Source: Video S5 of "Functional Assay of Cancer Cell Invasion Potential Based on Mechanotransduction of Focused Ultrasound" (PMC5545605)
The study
The authors apply low-intensity focused ultrasound, a non-contact mechanical stimulus, to cultured human prostate and bladder cancer cell lines of differing invasiveness while imaging intracellular calcium in many cells at once.

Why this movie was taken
It shows RT112/84 bladder cancer cells, a weakly invasive line, plated in a culture dish and loaded with the calcium dye Fluo-4 AM (grey scale, brighter when calcium rises). It is a single-panel epifluorescence view at 4× magnification. A 38-MHz transducer is focused on the cell layer; its focus is about 150 µm wide. A red asterisk marks the centre of the focus and is displayed only while ultrasound is on. In each experiment imaging lasted 300 s at 1 Hz, with ultrasound from 50 to 200 s. Playback is 60× real time; the exact interval between movie frames is not stated. No clock or scale bar is visible in the first and last frames.

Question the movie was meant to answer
Does calcium in these cells change during or after ultrasound stimulation, and if so, when and where relative to the focus?

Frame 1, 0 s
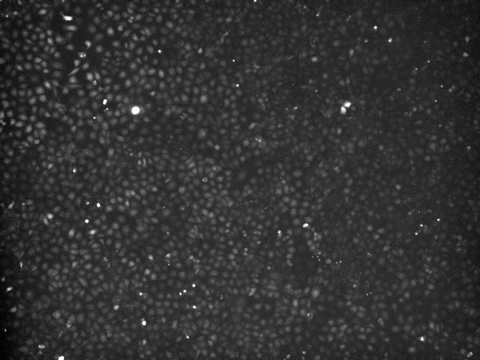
These RT112/84 bladder cancer cells are at rest, holding cytosolic calcium low. No asterisk marks a focus, so the ultrasound is off, and most cells show only dim Fluo-4 signal. They form a dense, nearly confluent epithelial sheet with a few sparser patches, so many neighbours are close enough to exchange signals.

In cells generally, pumps export calcium or load it into the endoplasmic reticulum, keeping cytosolic levels near 100 nM, about ten-thousand-fold below the medium. Opening plasma-membrane channels or ER IP3 receptors therefore raises calcium within seconds. Focused ultrasound will push on a patch about 150 µm wide, only several cells across. If these cells transduce that force, calcium could rise at the focus and perhaps spread through gap junctions or released ATP. In the authors' framework, such responsiveness tracks invasiveness, so this weakly invasive line may respond little.

A few scattered, compact cells or fragments are already very bright; they are probably rounded, dying cells with lost calcium control or concentrated dye, rather than signalling cells. The sheet is brighter toward one side, which may reflect uneven illumination or dye loading, so each cell must be judged against its own baseline. One frame cannot exclude spontaneous calcium transients.

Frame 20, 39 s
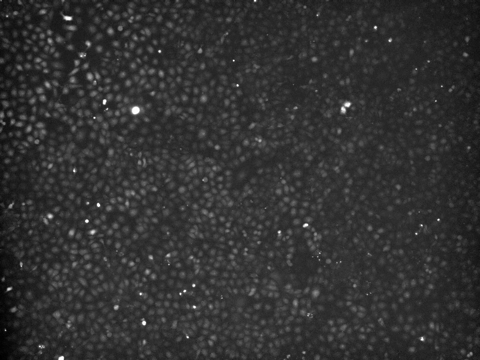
The RT112/84 cells stay at rest through this interval, with no cell or group of cells flashing and no wave crossing the sheet. No asterisk has appeared, so this is still the unstimulated baseline. Calcium leak into the cytosol is probably being matched by pumping into the ER and out of the cell.

This quiet period partly settles the earlier doubt about spontaneous activity: none of about 1,600 resolved cells rises more than a few per cent above the rest of the sheet, so transients are rare or absent here, though very faint ones could be missed. A cluster of cells lighting up after ultrasound begins would therefore stand out from background activity.

The scattered very bright, compact cells do not flash either, but many are at the top of the brightness range, where a further calcium rise could not show. A few that are not so bright creep up by several per cent. They may be damaged cells or trapped dye, but their apparent constancy cannot decide this.

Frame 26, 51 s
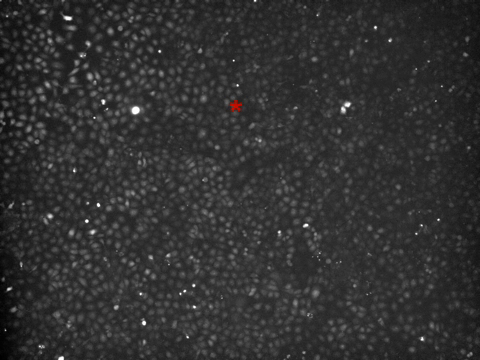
The RT112/84 cells have just come under ultrasound, and in these first few seconds they do not visibly respond. The asterisk first appears at about 49 s, matching the planned 50 s onset, and the neighbours around it keep the same dim Fluo-4 signal they had before. No rise spreads outward, and cells far from the focus are equally steady. The asterisk hides the one or two cells at the very centre, so a response confined to them would be missed.

The beam is nonetheless acting on the dish. A few compact, very bright bodies, roughly nine to thirty cell widths away, start to shift away from the focus within about 2 s of onset, while the attached cells stay in place. One had already crept slightly before, but it now jumps by about a tenth of a cell width. They are probably loosely held dying cells or debris pushed by outward acoustic streaming; the fluid itself cannot be seen.

Strong calcium entry through force-gated channels could brighten cells within a second or two, so the silence argues against a large, immediate influx in the visible cells. It does not rule out slower routes, such as ATP release followed by IP3-driven ER release.

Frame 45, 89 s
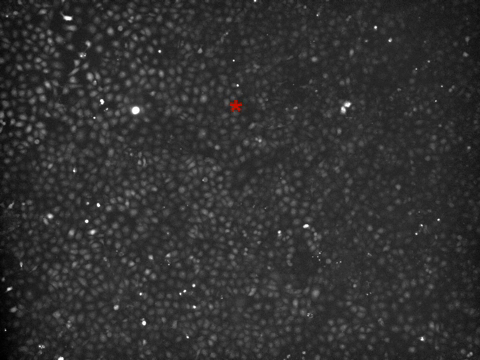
The RT112/84 cells still do not visibly respond after about 40 s of ultrasound. Cells bordering the focus keep their dim Fluo-4 signal and no neighbour-to-neighbour wave leaves them. One bright cell near the far edge of the sheet has brightened by about 12-15%, but it began creeping up before stimulation and lies some thirty cell widths away, so it is probably unrelated.

Meanwhile the loose bodies keep moving outward: a small fragment has tumbled about half a cell width away from the focus, and a paired bright body about a quarter. A mechanical push therefore lasts and reaches beyond the focus, although its size at the attached cells is unknown.

This somewhat weakens the slower route left open earlier. In many epithelia, ATP released by mechanically stressed cells acts on P2Y receptors, and the resulting IP3 empties ER calcium within seconds to tens of seconds. That relay has not visibly started here. It is still early, however: in the study's movie of invasive T24/83 cells, those near the focus begin to light up only about 30 s into stimulation. Perhaps RT112/84 cells have few force-gated channels, release too little ATP, or feel too little force. The frames cannot separate these options.

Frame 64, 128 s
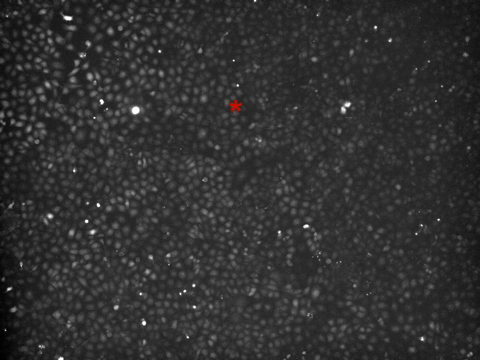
The RT112/84 cells remain calcium-quiet about 80 s into stimulation, roughly halfway through the planned ultrasound period. Cells around the asterisk keep their dim Fluo-4 signal, and nothing spreads from them. A handful of cells among about 1,600 drift slowly brighter, all ten or more cell widths from the focus and scattered singly, which looks like independent drift rather than a response.

The longer silence makes a slow build-up less likely: if the force were steadily releasing ATP or letting calcium leak in faster than pumps remove it, cells near the focus should be drifting brighter, and they are not. In the study's T24/83 dish, cells near the focus reach their peak by about this time. The loose bodies stay pushed outward, and the small fragment has now travelled most of a cell width, so the silence does not come from the beam having stopped.

More time under the beam may not help if the channels adapt. Piezo1, for example, inactivates within tens of milliseconds under steady force in other cells, though whether RT112/84 cells use it is not shown here. The simplest guess is that the stimulus stays below these cells' threshold. A response in the cells hidden by the asterisk, or one after ultrasound stops, remains possible.

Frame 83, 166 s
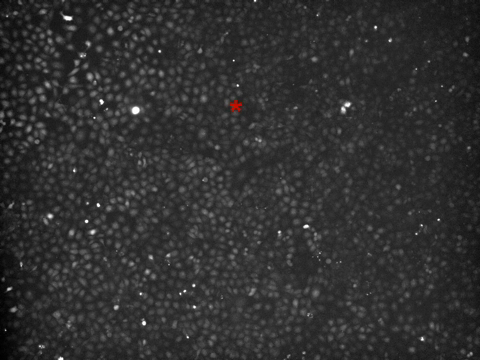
The RT112/84 cells around the focus still hold calcium low after almost 2 min of ultrasound. No wave or repeated flashing appears anywhere. Fewer than ten scattered cells, all ten or more cell widths away, have crept up by 10-35% relative to the sheet; their starts are staggered and they form no front, so they are probably drifting on their own. Cells releasing ER calcium through IP3 receptors often oscillate over tens of seconds, so the lack of oscillation suggests that this pathway has not been strongly engaged.

The silence also bears on heating. Water and plastic absorb 38-MHz sound, and warming could in principle open heat-sensitive TRP channels. Any warming here has evidently not produced a visible calcium rise near the focus, though temperature was not measured. The attached cells there also keep their shape and place while the loose bodies remain pushed outward, which argues against gross injury from prolonged exposure.

The whole sheet has dimmed by about 4%, probably through dye bleaching, which could mask a very small upward drift, but cells near the focus do not rise relative to distant ones. A response when the force is removed remains untested.

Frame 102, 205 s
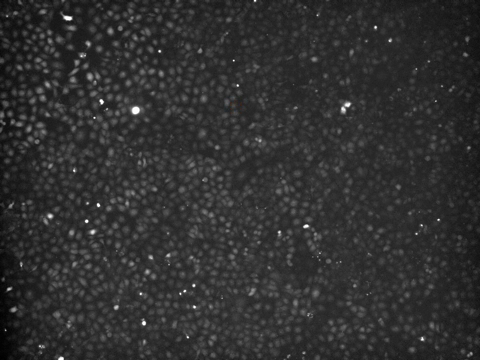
The RT112/84 cells near the focus have completed the ultrasound exposure without a visible calcium response, and they show none in the first few seconds after it stops. The asterisk disappears between about 199 and 201 s, matching the planned 200 s end, while Fluo-4 signal stays steady around the focus. About fifteen cells far from it are now more than 10% above their start, through the same slow, scattered drift.

The off-step is visible mechanically: within a few seconds the loose bodies that stay tethered start to creep back toward the focus, so the outward push has ended. The attached cells do not move.

The cells the asterisk had hidden are now exposed, and they are about as dim as their neighbours, although a faint trace of the marker still blurs them; the central one is about 5% below its pre-ultrasound level, no more than the dimming of the whole sheet. They are therefore not holding a large calcium load, which narrows the earlier doubt about a response confined to the centre. A brief spike under the marker could still have come and gone unseen.

Releasing a force can itself trigger calcium entry in some cells as the membrane recoils, but no fast off-response is visible here. A later one, for example through slowly accumulating ATP, remains possible.

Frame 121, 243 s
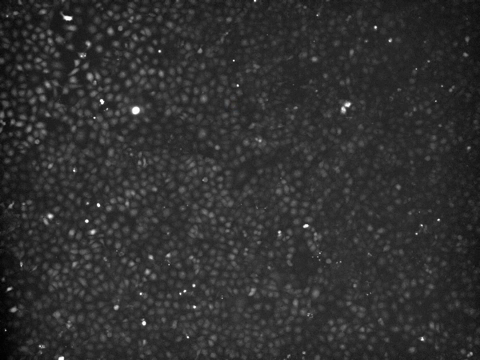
The RT112/84 cells stay calcium-quiet through about the first 40 s after ultrasound ends, so no delayed off-response has appeared. The cells at the former focus, now less blurred by the marker's fading trace, keep the same dim Fluo-4 signal as their neighbours, and no wave leaves them. About twenty scattered cells far away are more than 10% above their start; those still rising began before the beam stopped, so their drift does not mark its end.

The tethered loose bodies continue to creep back part of the way toward the focus, as expected for something stretched and then released, while the small fragment stays where it was carried.

This weakens the late ATP route. A small molecule such as ATP can diffuse on the order of 100 µm or more in tens of seconds, so a pool built up at the focus should already have reached nearby cells. Either little was released, or surface enzymes, dilution and probably the outward streaming during stimulation kept it below receptor threshold.

The flat signal near the focus also gives no hint that ER stores were emptied unseen: in many cells, strong emptying opens Orai channels and keeps calcium raised for minutes. The central cells remain attached and dye-filled, so their silence is not explained by gross damage.

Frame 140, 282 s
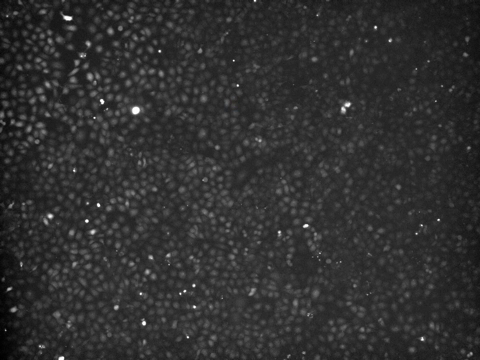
The RT112/84 cells near the former focus keep calcium low to near the end of the recording, about 80 s after ultrasound stopped. Fluo-4 signal stays flat there and in almost all of the sheet, with no wave or late flash. About twenty cells in 1,600, at least about ten cell widths from the focus, have crept slowly upward, most by 10-30% and one by nearly half. Their starts are staggered, some before ultrasound, so they probably reflect slow changes in individual cells.

For this dish, the answer is therefore no calcium response tied to stimulation or to its focus. Nor did the beam fail: it pushed loose bodies outward while it was on. That fits the study's idea that weakly invasive cells respond little to this force; in its movie of invasive T24/83 cells, a third or so light up, first near the focus.

Where RT112/84 cells fail is open. In invasive PC-3 cells, ultrasound releases ER calcium through pannexin-1, and the response also needs extracellular ATP [PMC7325310]; either step could be weak here. Without added ATP or an ionophore as a positive control, a weak downstream pathway cannot be excluded. Very small rises, or brief ones under the asterisk, could also have been missed.

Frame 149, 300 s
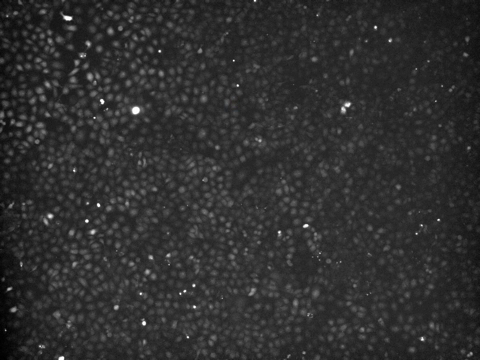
The RT112/84 cells around the former focus end the recording as they began, with cytosolic calcium low and no visible response in the final 18 s. The silence there now extends to about 100 s after ultrasound ended. The sheet as a whole has dimmed by about 5% since the start, probably by bleaching, and the few distant cells that drifted upward stay up or continue to rise without recruiting neighbours.

The scattered very bright cells are not all as fixed as they first looked: some have gained about 20% over the recording, others have lost 10-15%, and the most intense are too bright to judge. Slow loss or concentration of dye in unhealthy cells would fit, as would slow calcium change; the frames cannot tell these apart.

Retained dye and attachment suggest that most cells kept intact membranes, but do not show that their receptors and stores were ready to respond. A missing starter cell argues against large calcium entry, but ATP could be released and simply fail to trigger a visible ER response.

This dish fits the proposed link between weak invasiveness and weak mechanical responsiveness. Testing that link needs invasive lines under the same beam, and an ATP or ionophore control here.

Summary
RT112/84 cells form a dense epithelial sheet that keeps cytosolic calcium low, probably by pumping it into the ER and out of the cell. Force could raise calcium through membrane channels, ER channels, or released ATP acting through P2Y receptors and IP3-driven ER release. From 0 to about 49 s the resting cells show steady, mostly dim Fluo-4 signal. Ultrasound then runs until about 200 s. It visibly acts on the dish: a few loose bodies shift away from the focus within seconds of onset, and the tethered ones creep back when it stops. Yet the attached cells neither move nor respond: those around the focus do not brighten, and no flash, wave or oscillation appears anywhere to 300 s. The cells hidden by the marker are dim when uncovered. About twenty of some 1,600 cells, all about ten cell widths or more from the focus, drift slowly brighter at staggered times, some starting before ultrasound. Cells at the focus remain attached and dye-filled, so gross injury does not explain the silence. The beam may open too few channels or release too little ATP, or the ER response downstream may be weak. No ATP or ionophore control is shown.

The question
No: these weakly invasive cells show no calcium response tied to ultrasound, at the focus or away from it, during stimulation or after it. The movie answers this clearly for the visible cells: a single-cell flash of about 15% lasting 4 s would have stood out, and none occurs. Cells next to the focus never rise more than a few per cent above the sheet, and the central cell is about 5% below its starting level at 205 s, matching the dimming of the whole field. A short spike under the asterisk, or a very small rise, could have been missed. In the study's movie of invasive T24/83 bladder cells, those near the focus begin to light up about 30 s into stimulation and activity spreads outward, which shows that such a response would be visible. One dish of each line cannot establish the link to invasiveness.

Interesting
First, the loose bodies work as accidental flow markers. They move roughly away from the focus at onset, about nine to thirty cell widths from it, and several bodies in the study's BPH-1 movie do the same. Outward acoustic streaming is the likely cause. I am confident of the timing and less sure of the mechanism; tracer beads would map the flow and the shear on the cells. In other cells, shear from acoustic streaming can open Piezo1 [PMC7804118], so RT112/84 cells may be ignoring shear as well as direct pressure.

Second, the few cells that slowly brighten far from the focus have staggered starts and recruit no neighbours. They may be unhealthy cells losing calcium control, or cells changing thickness. I am sure they brighten and unsure why; a ratiometric dye, propidium iodide and an unstimulated dish would help.

Third, Fluo-4 marks separate ovals rather than filling the sheet edge to edge. The dye may be brightest over nuclei, or the cells may simply be thickest there, so thin margins could hide local calcium entry. This is plausible but unresolved at 4×; a nuclear stain and confocal imaging would test it.

